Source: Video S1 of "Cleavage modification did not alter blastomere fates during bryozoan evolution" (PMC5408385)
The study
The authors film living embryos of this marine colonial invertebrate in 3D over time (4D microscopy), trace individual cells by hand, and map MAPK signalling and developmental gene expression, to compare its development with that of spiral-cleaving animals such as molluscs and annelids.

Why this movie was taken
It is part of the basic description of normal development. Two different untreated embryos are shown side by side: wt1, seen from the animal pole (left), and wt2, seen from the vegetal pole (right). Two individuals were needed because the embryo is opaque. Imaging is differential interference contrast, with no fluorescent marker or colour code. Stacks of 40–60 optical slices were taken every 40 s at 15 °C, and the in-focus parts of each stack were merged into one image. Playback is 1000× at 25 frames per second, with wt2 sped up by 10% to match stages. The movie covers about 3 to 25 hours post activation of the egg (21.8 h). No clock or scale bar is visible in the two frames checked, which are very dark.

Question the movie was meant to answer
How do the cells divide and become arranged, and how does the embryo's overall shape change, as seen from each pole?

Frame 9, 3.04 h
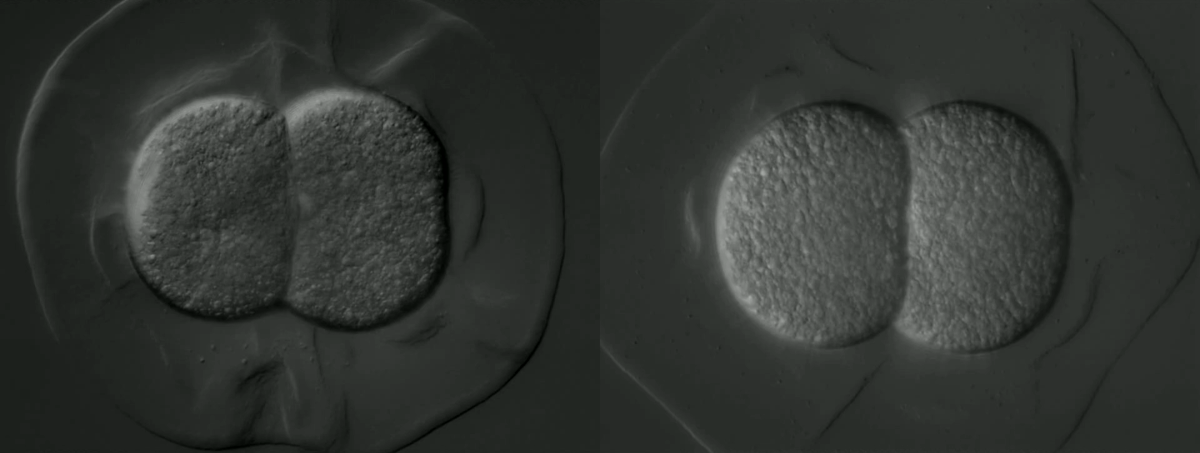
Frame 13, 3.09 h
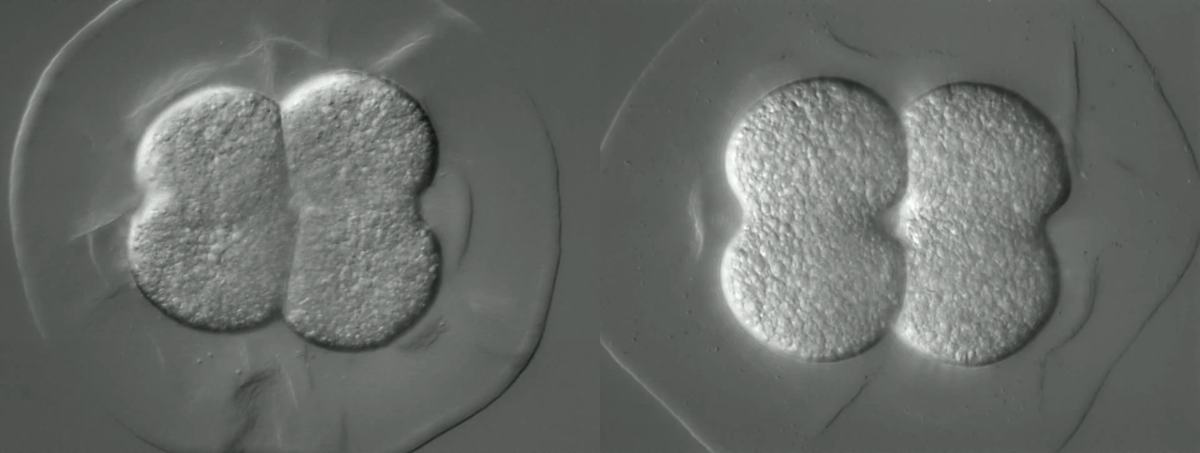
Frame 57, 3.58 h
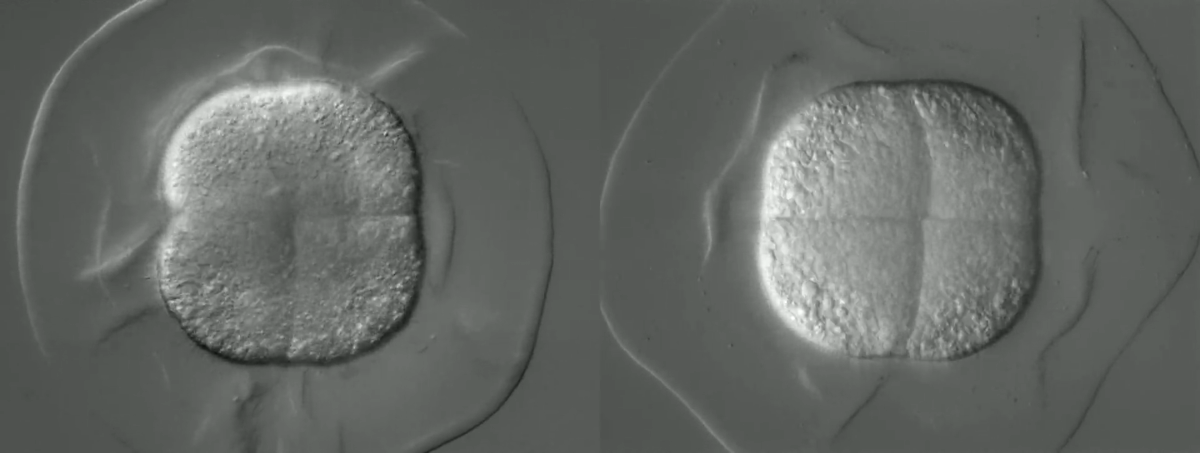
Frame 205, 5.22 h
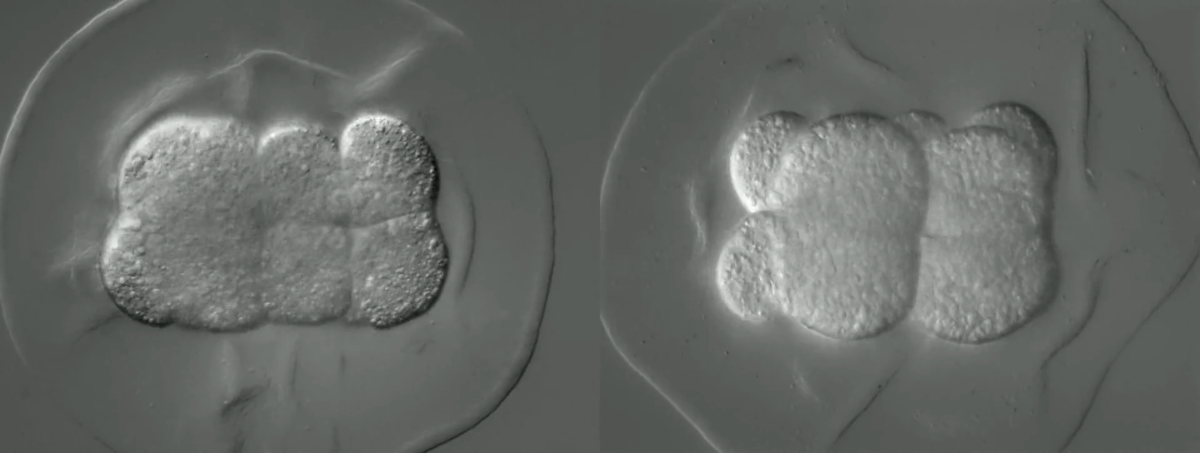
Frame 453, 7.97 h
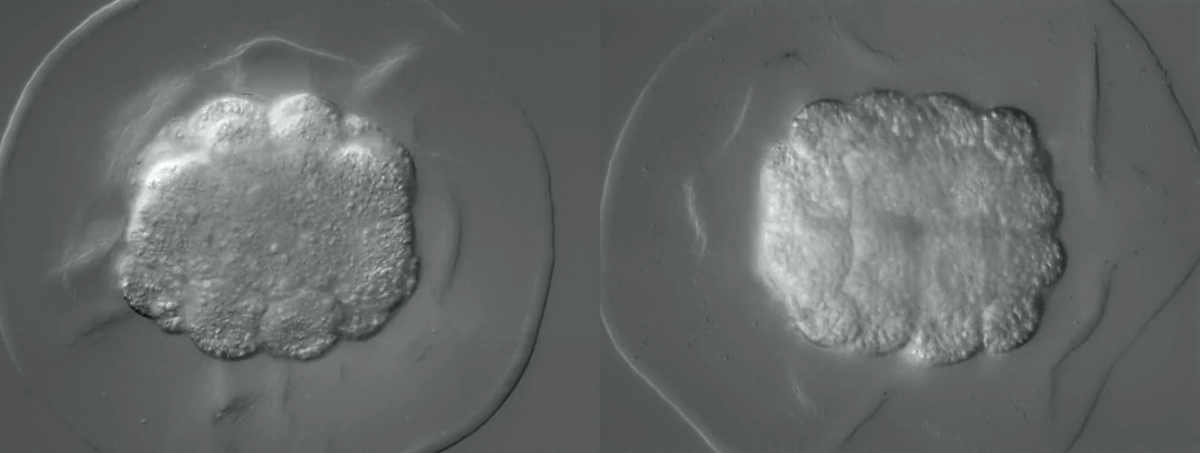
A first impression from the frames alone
The D-side delay may begin hours before the reported difference in cell-cycle timing. Frames: at 5.22 h one half of wt1 has split into inner and outer cells while the other half, which contains the later D sector, has only lengthened. At 6.77 h a large inner cell in that same sector is still rounded with a clear border while cells on the opposite long side already bulge out as a new row. At 7.39 h the opposite side is lobed while the D side is still nearly straight, and large round cells bud there at 7.97 h. Tracking cited in the notes places a D-quadrant delay at about 10-12 h. Inference: small lags on the same side in earlier rounds would suggest that the embryo is unequal before it looks unequal, perhaps through inherited cytoplasm. Tilt and uneven focus along that side could create part of the impression, and this is one embryo.

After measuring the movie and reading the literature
Early division lag is not a consistent D-side clock
In one bryozoan embryo the future rear quadrant does usually divide a few minutes late from early on, but in the authors' own charts this holds in only 1 of 3 fully plotted embryos, so it looks more like embryo-to-embryo variation than an early sign of the later two-hour delay.

The needed test is whether D is last in early divisions in several embryos. In the authors' Figure S3, by my colour reading, D is uniquely last in 8 of 10 early division events in wt1, 1 of 10 in wt3 and at most 1 of 10 in wt4. It therefore fails as a general rule, although wt1 itself fits the first reader's idea. The tests of cause, such as cytoplasm, blastomere volume or perturbation, could not be run.

The lag in wt1 is real at 5.22 h: the right half (A+B) furrows at frame 201, the left half (C+D) only by frame 209. In the authors' tracks B divides first and D last, about 7 min apart. The offset begins earlier, with AB about 3 min before CD at second cleavage; at third cleavage C is last. At third-quartet formation A and B precede C and D, though my marker measure and Figure S2 disagree on the exact order and size. The straight versus lobed sides at 7.39-7.97 h are a different matter: the straight side contains A as well as D and is bright and blurred, so tilt is the likelier cause.

In wt3, the one other embryo scorable in the movies, D divides with A and B at fourth cleavage and C is last. The CD half furrows first at second cleavage, opposite to wt1. Evidence against my reading: C and D trail by one 80 s sample at wt3 third cleavage; D is last in wt2, as in wt1, at the animal fourth cleavage, so 2 of 4 embryos there; wt4 has D slightly last in one pair.

The late D events differ in size and even in sign: 1de11 is 2 h late and 3D 3.5 h late, but 1di12 is about 1 h early. That does not look like a small general slowdown growing larger (inference). Activated MAPK is not detected at 16 cells and is first seen at 28, compatible with later specification but not proof of it.

The source paper plots the lag and calls early quartets mostly synchronous. The nearest other paper I opened, on Ilyanassa, reports CD before AB at second cleavage, the reverse of wt1.

Verdict: a real, persistent, minutes-long lag in one embryo, already plotted, best read as individual variation. Many more embryos at full frame rate, with quadrants assigned without sight of early timing, would settle whether a weak bias exists.

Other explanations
1. True early D bias, e.g. inherited cytoplasm (about 10%). For: 8 of 10 events in wt1; animal fourth cleavage in wt1 and wt2 (2 of 4 embryos). Against: 1 of 10 in wt3, at most 1 of 10 in wt4; D among the first in wt3 fourth cleavage; CD half first at wt3 second cleavage; activated MAPK not detected at 16 cells and first seen at 28, which does not exclude an undetected earlier bias.
2. Tilt and focus as the whole account (about 3%). Fits the straight/lobed sides at 7.39-7.97 h; does not fit the half with furrows beside a half without at 5.22 h, nor the tracked divisions.
3. Half-specific physical cause in wt1, such as slightly unequal first blastomeres or local temperature (about 7%). Untested: volumes were not measured.
4. Splice or frame artefact: rejected. The change is continuous over consecutive kept frames and appears in three renderings, though all come from one recording.

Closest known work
PMC5408385 (source, opened): same embryo and cells, quadrant timing plotted; early lag treated as near-synchrony. What is left as new is only the count across rows, and that speaks against a general D lag.
PMC2676505 (Ilyanassa, passages opened): second cleavage slightly asynchronous with CD before AB; 1CD lead second-quartet formation; 1d divides 30-35 min after 1a-c. Same: small half-embryo asynchrony, later D-lineage delay. Differs: unequal polar-lobe cleavage and opposite early sign to wt1.
PMC9380389 (sea star; abstract only): early cell-size asymmetry predicts an axis; related idea, different trait.
PMC10730015 (Ilyanassa organizer; abstract only).
No other bryozoan timing study appeared in my searches.

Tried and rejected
First draft said the wt1 lag was C plus D rather than D; the Figure S3 count shows D itself is usually last there, so this was narrowed. Marker-spread measurement on S4 is noisy (overlapping, fading circles) and disagrees with Figure S2 on whether A or B forms its third-quartet cell first. wt3 was matched between S3 and S2 by cross-correlation: 180-degree rotation 0.80 against 0.54-0.64; the same procedure recovered the known wt1 rotation, 0.66 against 0.46-0.55. wt4 gave the same best rotation value of 0.73 against the wt3 panel, so the match supports orientation, not identity; identity comes from the captions. S5 did not open under the guessed name; wt2 was viewed but not scored by quadrant. Figure S3 was read by colour, so differences of about 2 min are uncertain, and the 10 events within an embryo are not independent.

